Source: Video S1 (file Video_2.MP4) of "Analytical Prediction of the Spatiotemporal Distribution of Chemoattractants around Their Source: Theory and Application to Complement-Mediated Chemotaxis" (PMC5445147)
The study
The authors model how a chemoattractant spreads around a spherical source and compare the model with experiments on single human neutrophils placed near microbes or model particles.

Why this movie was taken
It presents six example experiments. A non-adherent, initially quiescent, unprimed human neutrophil is held by a micropipette. A bacterial, fungal or model target is brought near it without contact, using a micropipette or optical tweezers, and may be moved to another side or away. The last example uses Cryptococcus neoformans; the other targets should be read from on-screen labels. The medium contains 10–20% of the donor's own serum. No fluorescent marker is mentioned. Text cards open and close the movie; the yellow-to-blue halo on them is a drawing of chemoattractant concentration, not a measurement. Playback speed, frame interval and scale are not stated.

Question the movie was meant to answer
Does a neutrophil's shape change when each target is nearby or moved, and if so, where and how?

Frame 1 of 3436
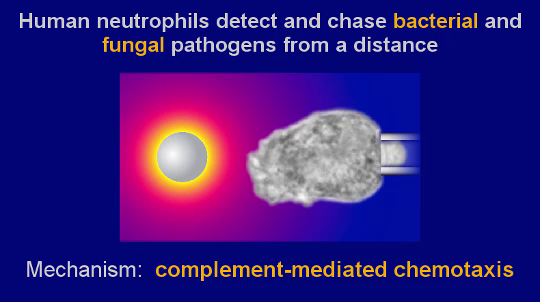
A human neutrophil is about to act as a living sensor for complement activation on a nearby microbe. In serum, complement proteins deposit on foreign surfaces, where convertases cleave C3 and C5. The large fragments can stay on the target as opsonins, while the small anaphylatoxins C3a and C5a diffuse away, forming a cloud that is densest at the surface. From other work, neutrophils read such gradients through G-protein-coupled receptors, which drive actin polymerization on the side facing the source. On a substrate this would power crawling. Here the cell is held by a pipette and has nothing to crawl on, so its response should appear as a protrusion aimed at the target. The donor's serum supplies the complement, and moving the target tests whether the protrusion follows the source.

No experiment has begun: this is a title card, and its halo is a drawn concentration, steep near the sphere and fading across the cell. The pictured neutrophil illustrates the expected response, with a rough, tapered front toward the source and a smoother, rounded rear partly drawn into the pipette. The card names complement-mediated chemotaxis as the mechanism, but shape changes alone will show directional sensing, not which molecule carries the signal.

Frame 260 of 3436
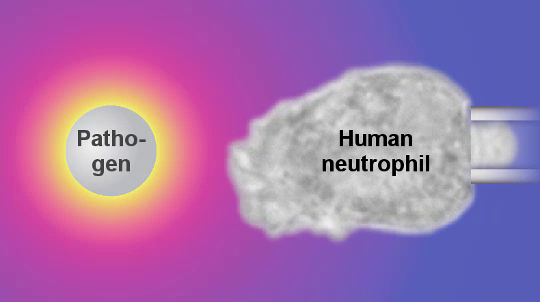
The neutrophil has not yet been tested: the drawing is only enlarged, and its sphere and cell are named as pathogen and human neutrophil. The cell keeps exactly the same outline throughout, so it shows no response over time, and the halo's final paling is the card fading out, not anaphylatoxin dispersing.

The drawing does make the model's prediction clearer. Molecules released from a small sphere spread into an ever larger volume, so their concentration falls quickly with distance, and the drawn cell's near side sits in a higher concentration than its pipette-held rear. Neutrophils are known to compare receptor occupancy across their own length, so this difference could tell the cell where the source lies without contact. In the recordings, a quiescent cell should therefore start round and protrude only on the side facing the target.

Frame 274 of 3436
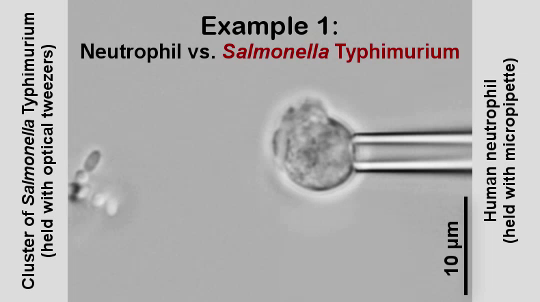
The neutrophil already appears polarized as the first real experiment opens, so my expectation that it would start round does not hold here. Its free side carries a rough, lobed cap, while the rest, including the part beside the pipette, stays smooth and rounded. Such a cap is probably actin-driven ruffling. It points to one flank rather than straight at the *Salmonella*, a cluster of rods roughly 17 µm away by the scale bar, about two cell diameters. The cell may be answering an earlier position of the bacteria or starting to respond to a distant source, or the ruffling may be spontaneous.

The scene fades in as a still picture, so the unchanged shape says nothing about the cell's behaviour and cause cannot yet be assigned. *Salmonella* lipopolysaccharide is known to activate complement in serum, which could supply C5a, but bacteria also shed formyl peptides that attract neutrophils. A cap that turns toward the cluster would support directional sensing.

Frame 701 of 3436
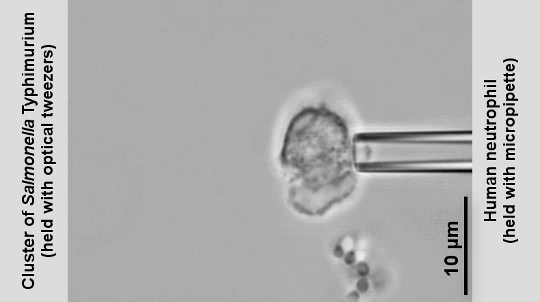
The neutrophil is tracking the *Salmonella* and rebuilding its front each time they are moved, but always after a lag. The cluster changes flanks four times after its first approach, and each time the cell ends with a rough protrusion on the bacterial side, without contact. Before that, the old front outlives the move. After one move the front passes through a peak on the free side before a cap forms on the bacterial flank. Before the latest one, a ragged lobe stretched the cell to about 15–16 µm; it still pointed the old way when the bacteria were already across from it. A thin ruffled cap then rose on the bacterial side while the old lobe shortened into the body. These reversals strongly support directional sensing over the spontaneous ruffling I considered, although the opening cap's cause stays open.

The protrusion now is a broad, smooth lobe, much clearer than the granular body. A dense actin meshwork that excludes granules would explain this, with receptors probably restarting Rac-driven polymerization on the newly exposed side while the old front contracts. The two ends coexist during the switch, so rolling of the whole cell around the pipette cannot explain it.

Formyl peptides could steer a cell similarly, but in the same kind of experiment chemotaxis toward *S.* Typhimurium was found to depend on complement C5a (PMC4125291).

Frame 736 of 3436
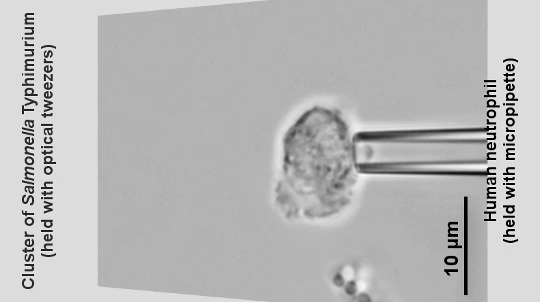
The neutrophil keeps its front toward the *Salmonella* but remodels it. The broad, clear lobe gives way to a lower, uneven front, with a small ruffled knob on the flank away from the pipette. The front's outer edge hardly retreats; instead, granular cytoplasm now occupies much of the formerly clear zone, and the waist beside the pipette fills out. The actin meshwork that probably excluded granules may be loosening at its base while new polymerization builds the knob, as in the continual turnover of neutrophil fronts.

The bacteria now sit roughly 2 µm farther away, still on the same side. A weaker or shallower gradient could explain the smaller clear zone, but ordinary ruffling or a lobe moving out of focus could look alike. The opposite side forms no competing front, so polarity survives this small retreat.

The change ends early; afterwards the cell is frozen while the scene turns away, so this stillness says nothing about its response.

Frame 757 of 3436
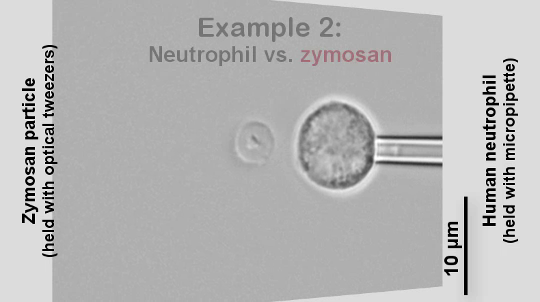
A fresh neutrophil now faces zymosan, and this one looks quiescent. It is round, about 9 µm across, with granules spread throughout and no clear lobe or ruffle, even on the side facing the particle. A contractile cortex under even tension would hold such a sphere. This is the resting start I expected, which the *Salmonella* cell lacked; the two cells are separate, so the rounding is not recovery of the first. Its apparent widening is only the scene turning into view.

The zymosan, about 4–5 µm across, sits roughly 3 µm away without contact. Zymosan is a yeast cell-wall preparation known to activate complement strongly, mainly through the alternative pathway. Being non-living, it should secrete no fresh formyl peptides, so a response here would favour C5a more than the bacterial test could. The missing front may mean that anaphylatoxins have not yet accumulated, or that receptor signalling has not yet reorganized actin.

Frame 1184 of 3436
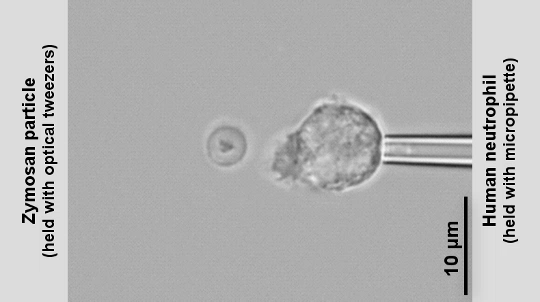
The neutrophil has left its resting state and now steers toward the zymosan, building a rough front about 3 µm long that points at the particle across a gap of 2–3 µm. The first ruffle rose on the free side, facing the particle nearby. The cell then followed it round: a second lobe grew on one flank beside the remains of the first, then fronts formed on alternating flanks, and now one forms on the free side again. Each move caught the old front still pointing the wrong way, sometimes with the particle distant or out of view, so polarity outlasts the stimulus and lags behind a moving source.

The turns do not all look alike. In one, the old lobe shrank to a low knob and the cell became nearly round before a new front grew opposite. In the next, a new ruffle grew beside the zymosan while a remnant persisted on the opposite flank. That overlap again argues against whole-cell rolling, and favours new actin assembly on the exposed side as the old front is dismantled. A small ruffle still lingers on the last-used flank.

Because zymosan secretes no fresh formyl peptides, complement-derived C5a becomes the likelier cue, though nothing here blocks it to prove the point.

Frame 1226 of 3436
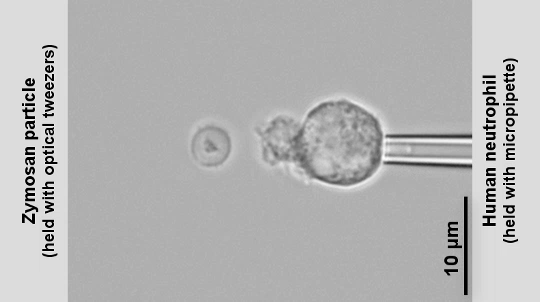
The neutrophil now commits to a single front and reaches further after the zymosan as the particle is drawn about 1.5 µm away. The front lengthens from about 3 to 4 µm or slightly more, and its axis swings from one side of the particle to point almost straight at it. Its tip follows closely enough that the gap stays near 2.5 µm, so contact is not what drives the growth.

Meanwhile the ruffle left on the flank sinks to a low peak, and the body rounds up behind a narrow neck. Probably actin assembly is concentrating at the folded, uneven tip, where C5a would be highest, while myosin-driven cortical tension smooths the body and helps suppress rival protrusions. Because the cell cannot crawl, this chase appears only as elongation.

Most of the change comes early; the final image appears frozen, so its stillness does not show that growth has stopped.

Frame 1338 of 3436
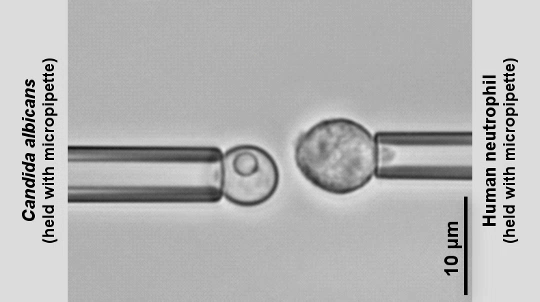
A third neutrophil, now facing *Candida albicans*, is still round at the moment the yeast is brought close. It is about 8 µm across, with granules throughout and no clear lobe. Its free edge is slightly uneven, but this was already so before the approach, so I would not call it a response. The short tongue inside the pipette is probably cortex drawn in by suction, not an actin-driven front.

The yeast, about 6 µm across with what is probably a vacuole inside, has just moved from roughly 4.5 to 2 µm away and toward one flank, without contact. Most of this scene was a still picture behind its title, and the yeast was moved only at the very end, so the missing front does not yet mean a delay. Even a prompt cell would need time for receptor signals to reorganize actin. *Candida* wall glucans and mannans are known to activate serum complement. A living yeast could also release attractants of its own, so this target isolates C5a less cleanly than zymosan. A front toward the yeast would show directional sensing.

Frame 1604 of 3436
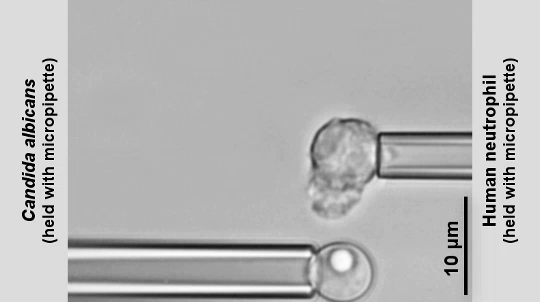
The neutrophil has switched from rest to active pursuit of the *Candida*, and it rebuilds its front each time the yeast changes sides. A ruffled front first grows on the free side, beginning very soon after the yeast was brought close, so the round cell before it was a cell about to answer rather than an indifferent one. When the yeast is moved to one flank, a new peak rises there while a pointed remnant of the first front persists.

The next reversal shows a clear lag: with the yeast already on the opposite flank, the lobe still points to the old side. It shrinks to a low corner, leaving the cell nearly round, but the turn is not simply collapse followed by regrowth: a thin, clear cap rises on the yeast's flank before the old corner has gone. The cap then becomes a ruffled front that extends to almost 4 µm, across a gap of about 2.5 µm. Probably actin assembly starts on the exposed side early, and the new front grows large only as the old network loses receptor drive and contracts. The body shrinks from about 8 to 7 µm as cytoplasm moves into the lobe.

C5a fits, but yeast-derived attractants remain possible; in matching experiments neutrophils made no such front toward *Candida* when serum was absent or heat-treated (PMC4466529).

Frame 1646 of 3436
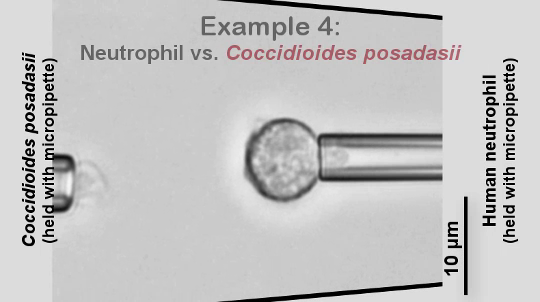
A fourth neutrophil, now paired with *Coccidioides posadasii*, starts essentially at rest. It is round, about 8.5 µm across, with granules reaching nearly to its edge and a short rounded tongue held in the pipette. Two faint irregularities on its free side could be small membrane folds or the first ruffles, but neither is a real front. The *Candida* cell kept its front to the end of its scene, so this rounding is a new cell's baseline, not recovery; its widening is only the scene turning into view.

The fungus is a pale, thin-outlined body only a few micrometres across, so it is probably an endospore (2–7 µm) rather than a mature spherule (15–60 µm; PMC4466529), though the label does not name the stage. At roughly 13 µm away, much farther than the zymosan or *Candida* at their starts, it would probably give only a weak, shallow C5a gradient. Complement activation may also have barely begun. If distance is the limit, bringing the fungus closer should trigger a front.

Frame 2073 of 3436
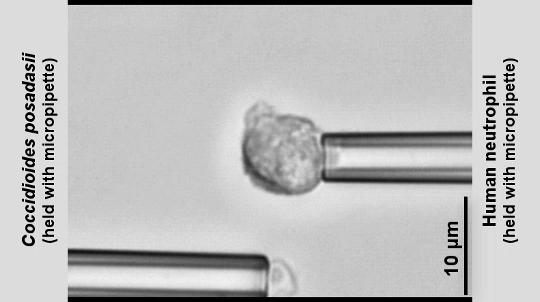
The neutrophil has gone from rest to chasing the *Coccidioides*, and is now caught between directions. With the fungus still about 13 µm off, only small points stood on the free side. Once it was brought to about 7 µm, a clear, ruffled front grew toward it, first about 2.5 µm long across 5 µm, then a narrow ragged tongue about 6 µm long whose tip came within about 2 µm of the fungus. This fits my idea that distance was limiting, though C5a also had more time to accumulate.

When the fungus moved to one flank, new ruffles rose there while the old tongue was still shrinking, and became a necked lobe nearly 5 µm long. When it crossed to the opposite flank, that lobe sank into an almost round cell with only a thin cap on the newly facing side; the cap grew into a hood-like front. After the fungus returned, this front trailed as a point before a lobe rebuilt on the first flank.

Now the fungus has crossed once more, yet only a 2 µm knob persists on the abandoned flank, and no clear front faces the source. Probably the old actin network is contracting as receptor signalling begins to build a new one. In this one cell, old and new fronts sometimes overlap and sometimes pass through near-roundness. The cue itself is not identified here, but in the same assay this response required native serum (PMC4466529).

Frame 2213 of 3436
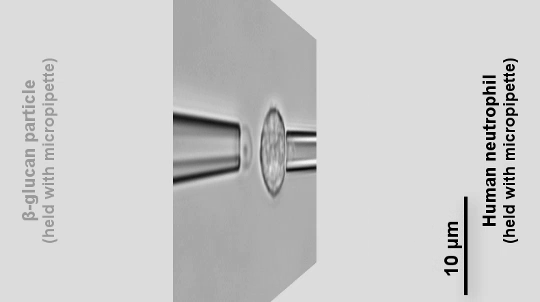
The neutrophil completes its turn toward the *Coccidioides* and then reverses once more, which supports my guess that it was caught mid-switch. The leftover knob vanishes while a rough lobe grows on the fungal side and stretches the cell to about 12–13 µm. After the fungus changes flanks, the body rounds up under a broad, low ruffle on the newly facing side. That ruffle becomes a necked lobe nearly 5 µm long, then a ragged tip that stays extended as the fungus draws away.

The tongue inside the pipette is longest when each front is young and shortens as the front extends. Rising cortical tension may be pulling it out, supplying membrane and cytoplasm to the lobe, although a change in suction could do the same.

A fifth neutrophil now faces a β-glucan particle. It appears at rest, granular with a smooth edge; its narrowness is the scene turning. β-glucan is known to activate complement, and a purified particle should secrete no microbial attractants, so a front here would favour C5a.

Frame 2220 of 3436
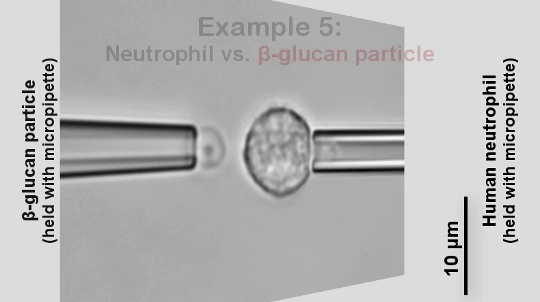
The neutrophil stays at rest, so nothing biological has visibly changed; its apparent widening is only the scene turning into view. The fuller view confirms a quiescent start: the cell is about 9 µm tall, granules reach almost to its edge, and a short, faint tongue sits inside the pipette. No clear lobe or ruffle faces the β-glucan.

The particle is already close, probably 2–3 µm away, so distance is unlikely to be what holds this cell back, unlike my suggestion for *Coccidioides*. More likely, too little C5a has accumulated, or its receptors have not yet reorganized actin. The particle is about 4 µm across, pale and thin-rimmed, which would fit a hollow yeast-wall shell. Neutrophils can bind β-glucan directly through complement receptor 3, but that needs contact. A front that forms across this gap would instead point to a diffusing signal such as C5a.

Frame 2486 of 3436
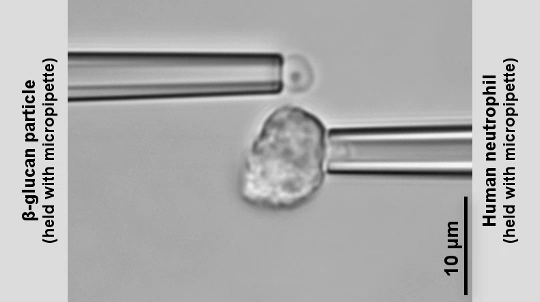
The neutrophil has left rest and pursued the β-glucan particle, and it is now caught out by the latest move. A low ruffled cap formed on the side facing the particle almost as soon as the still opening picture gave way to live recording, so the round start was not evidence of a slow response. As the particle was drawn back, the cap grew into a ragged front about 5 µm long aimed at it.

When the particle moved to one flank, the front stayed on the free side at first, bulging toward the particle at its nearer corner, then came to lie on that flank. This looks more like steering, with actin assembly favoured at one edge of an existing front, than the separate new front the *Candida* cell built on its yeast's flank. Now the particle sits on the opposite flank, only about 1.5 µm from a smooth edge, while the rough lobe still points the old way. Polymerization probably has not yet restarted there.

With no contact seen, complement receptor 3 binding is an unlikely trigger. C5a fits well, though nothing here blocks it.

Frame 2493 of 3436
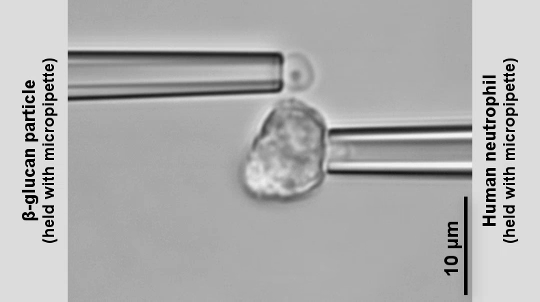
The neutrophil is starting a new front on the flank facing the β-glucan particle, so the missing response there was a lag. A thin, clear, slightly ruffled cap, roughly 1 µm high, now rises beyond the previously smooth edge and narrows the gap, still without visible contact. Receptor signalling has probably restarted Rac- and Arp2/3-driven actin assembly just beneath the membrane, building a meshwork too dense for granules to enter.

At the same time, the opposite flank pulls in by a similar distance and the old lobe's angular corner becomes rounder, though its granular bulge persists. The old front is probably losing receptor drive and contracting as the new one begins. A shift of the whole cell toward the particle could look similar, but the dark body edge stays almost in place beneath the cap, which favours local growth. With both sides changing together, this switch resembles the zymosan and *Candida* cells, where a new cap or ruffle also rose before the old front had gone.

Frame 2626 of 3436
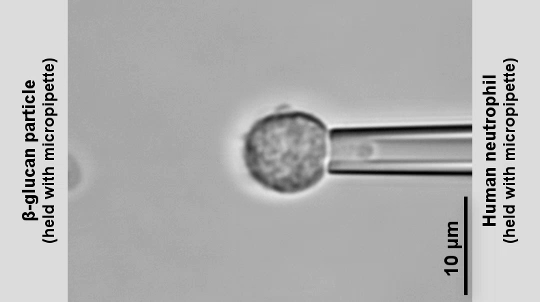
The neutrophil finishes its turn toward the β-glucan particle, then returns to rest once the source is taken far away. The thin cap first became a broad ruffled front, and the old lobe was absorbed into a rounded rear, confirming that the earlier change was a real switch. After the particle was withdrawn, the cell was still stretched to about 13 µm on the abandoned flank. The front then shrank to a peak, leaving a nearly round cell about 8.5 µm across with only a tiny surface remnant.

With the particle now roughly 17 µm away, C5a at the cell is probably too dilute to sustain actin assembly. Because small proteins diffuse such distances within seconds, persistence of the front more likely reflects slow network disassembly than lingering C5a. Receptor desensitization could contribute.

The pipette tongue lengthens to about 4.5 µm as the front collapses. This fits falling cortical tension, the reverse of what I proposed for *Coccidioides*, although altered suction remains possible.

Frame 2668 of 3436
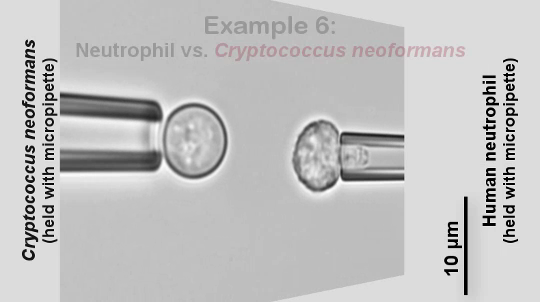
A sixth neutrophil now faces *Cryptococcus neoformans* and starts essentially at rest. It is about 7.5 µm tall, with granules reaching its edge and no clear lobe toward the yeast. The finely scalloped outline runs around most of the free surface rather than just the facing side, so it is probably the folded membrane of a quiescent cell, a reserve that later protrusions can draw on. Granular cytoplasm fills the tongue in the pipette. The β-glucan cell stayed nearly round until its scene turned away, so its return to rest after withdrawal held for as long as it was shown.

The yeast is about 7 µm across and roughly 8 µm away, allowing for the turning view. *Cryptococcus* is known to carry a polysaccharide capsule, hard to see without special contrast, where the alternative pathway deposits C3 (PMC4006888). C5a could arise there, but shed capsule polysaccharide is reported to dampen neutrophil migration, so this response could be slower or weaker. A front appearing on approach would show that sensing still works.

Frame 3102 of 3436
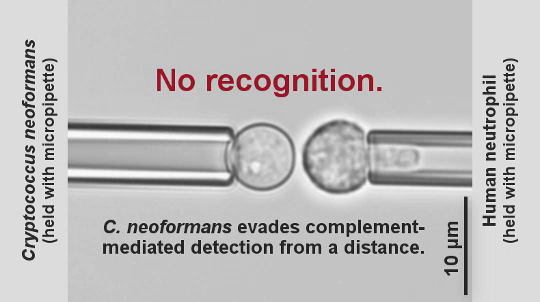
The neutrophil stays at rest although the *Cryptococcus* is brought from about 8 µm to 3–4 µm and finally less than 1 µm away, without visible contact. It remains about 7.5 µm across, with granules reaching its facing edge and no clear lobe. The slightly rough outline does not grow, supporting membrane folds rather than early ruffling. Its tongue in the pipette stays near 4.5 µm, giving no sign of cytoplasm moving into a front.

The other targets drew fronts across wider gaps, so distance alone cannot explain this silence. The authors' label calls it evasion of complement-mediated detection, and in a separate series of the same assay neutrophils never showed chemotaxis toward this yeast (PMC4466529). Probably little C5a escapes: most capsule-bound C3 is found as iC3b (PMC4006888), which cannot support further convertases. Shed polysaccharide dampening the neutrophil, or too short an exposure, remains possible, and this cell is not shown answering another target.

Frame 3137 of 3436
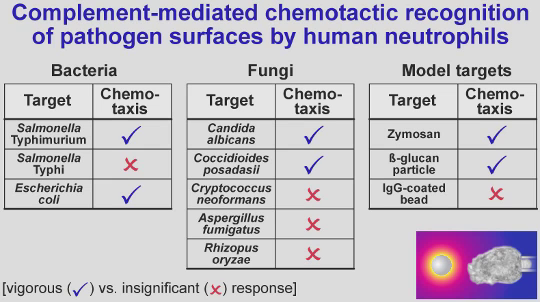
The last neutrophil stays round and frontless until its scene fades, so its silence toward *Cryptococcus* stands. The authors' summary now places the six cells in a wider pattern. It matches every response seen here and adds five targets not shown: *E. coli* is scored as drawing a vigorous response, while *Salmonella* Typhi, *Aspergillus*, *Rhizopus* and IgG-coated beads are scored as insignificant.

The pattern suggests that surface chemistry, rather than being a microbe, decides whether a neutrophil is called from a distance. The *Salmonella* pair is most telling: the responding bacteria were labelled Typhimurium, and Typhi probably sheds formyl peptides too, so its failure weakens that alternative. In other work, Typhi's Vi capsule limits complement deposition, and removing it restores neutrophil chemotaxis (PMC4125291), much as I proposed for *Cryptococcus*; masked cell walls may similarly hide *Aspergillus* and *Rhizopus*. IgG beads can engage Fc receptors on contact, but probably release too little C5a to be sensed remotely. The table reports outcomes only; without C5a blockade in this movie, complement remains the best-supported cue, not a proven one.

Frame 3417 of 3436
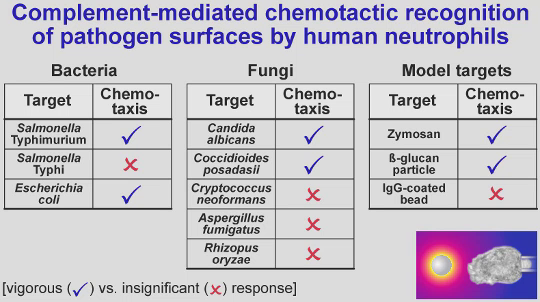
No cell is being observed any more: the authors' summary stays unchanged apart from fading, so it adds no new response. Its key grades responses as vigorous or insignificant, so a cross may hide a weak response, and does not mean that the target failed to activate complement.

Across the recordings, neutrophils answered five of six targets without contact by building a front toward the source and rebuilding it, after a lag, when the source moved. Whether the first response was delayed cannot be judged, because the round opening views were mostly still pictures. This fits continual gradient reading, in which receptors probably favour actin assembly on the exposed side while the old front contracts. Only the cell facing *Cryptococcus* stayed round. Such long-range sensing would let neutrophils find microbes before touching them, and poor anaphylatoxin release would let some microbes go unnoticed until contact.

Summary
Human neutrophils act here as remote sensors. In serum, complement activated on a target surface is known to release C5a. A neutrophil facing the source reads the gradient through receptors that probably direct actin assembly to the exposed side. Held by a pipette, it can only reach.

The *Salmonella* Typhimurium cell (frames 274–736) began already capped, then rebuilt its front on the bacterial side after each of several moves, lagging each time. The zymosan cell (757–1226) went from round to a front facing the particle, followed it around both flanks and back, and finally pointed at the retreating particle. The *Candida* cell (1338–1604) began its front soon after the yeast was brought close, then followed two changes of side. The *Coccidioides* cell (1646–2213) responded strongly once the fungus was brought to about 7 µm and followed several moves. The β-glucan cell (2213–2626) switched flanks, then became nearly round after the particle was withdrawn. The *Cryptococcus* cell (2668–3137) stayed round even with the yeast less than 1 µm away. The frames carry no clock and playback speed is unstated, so these are positions in the movie, not durations. Each scene opens on a still picture, so the delay before a first response cannot be read.

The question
Yes for five targets. The neutrophil pushes a rough, often granule-poor front from the side facing the source, without visible contact, and rebuilds it, after a lag, when the source changes sides. The clearest evidence is in the *Salmonella* reversals by frame 701, the zymosan sequence (757–1226), *Candida* by 1604, *Coccidioides* (1646–2213) and the β-glucan switch (2486–2626). Only *Cryptococcus* drew no clear front (2668–3137).

The movie answers whether and where shape changes clearly for these single cells. It answers how only partly: actin and C5a are inferred, with no marker, C5a blockade or serum-free control. Other work with the same assay supplies part of this: responses to zymosan, *Candida* and *Coccidioides* were lost without serum or in heat-treated serum (PMC4466529), and chemotaxis toward *S.* Typhimurium depended on C5a (PMC4125291). The closing table lists further targets but does not show them.

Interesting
1. A new front can begin before the old one is gone. In all five responding cells a thin cap or ruffle facing the target coexisted with the old front at some switch (near frames 691, 1099, 1513, 1843 and 2493). The old front sometimes shrank enough to leave the cell nearly round in between, but this varied within one cell: the zymosan and *Coccidioides* cells did both. So the style of turning is probably not set by the target. Confidence is moderate; standardized moves with an actin reporter would show what decides it.

2. Polarity outlasts the stimulus. Old fronts kept pointing the wrong way after moves (for example near 679 and 2065), and the β-glucan cell was still stretched toward the abandoned flank after withdrawal, then rounded (2626). The authors' simulation has the C5a cloud of a small source forming and dispersing within seconds, so slow actin disassembly is the likelier cause, but without a timescale here this is tentative. Timed withdrawal with C5a-receptor blockade or myosin inhibition could separate lingering signal from slow mechanics.

3. The tongue in the pipette changes with the front. It shortened as *Coccidioides* fronts extended (about 3.5 to under 2 µm by 2213) and lengthened as the β-glucan front collapsed (about 2 to 4.5 µm by 2626). Cortical tension may rise during protrusion and fall afterwards. Confidence is low, because suction could have changed. Recording pressure alongside tongue length would test this.

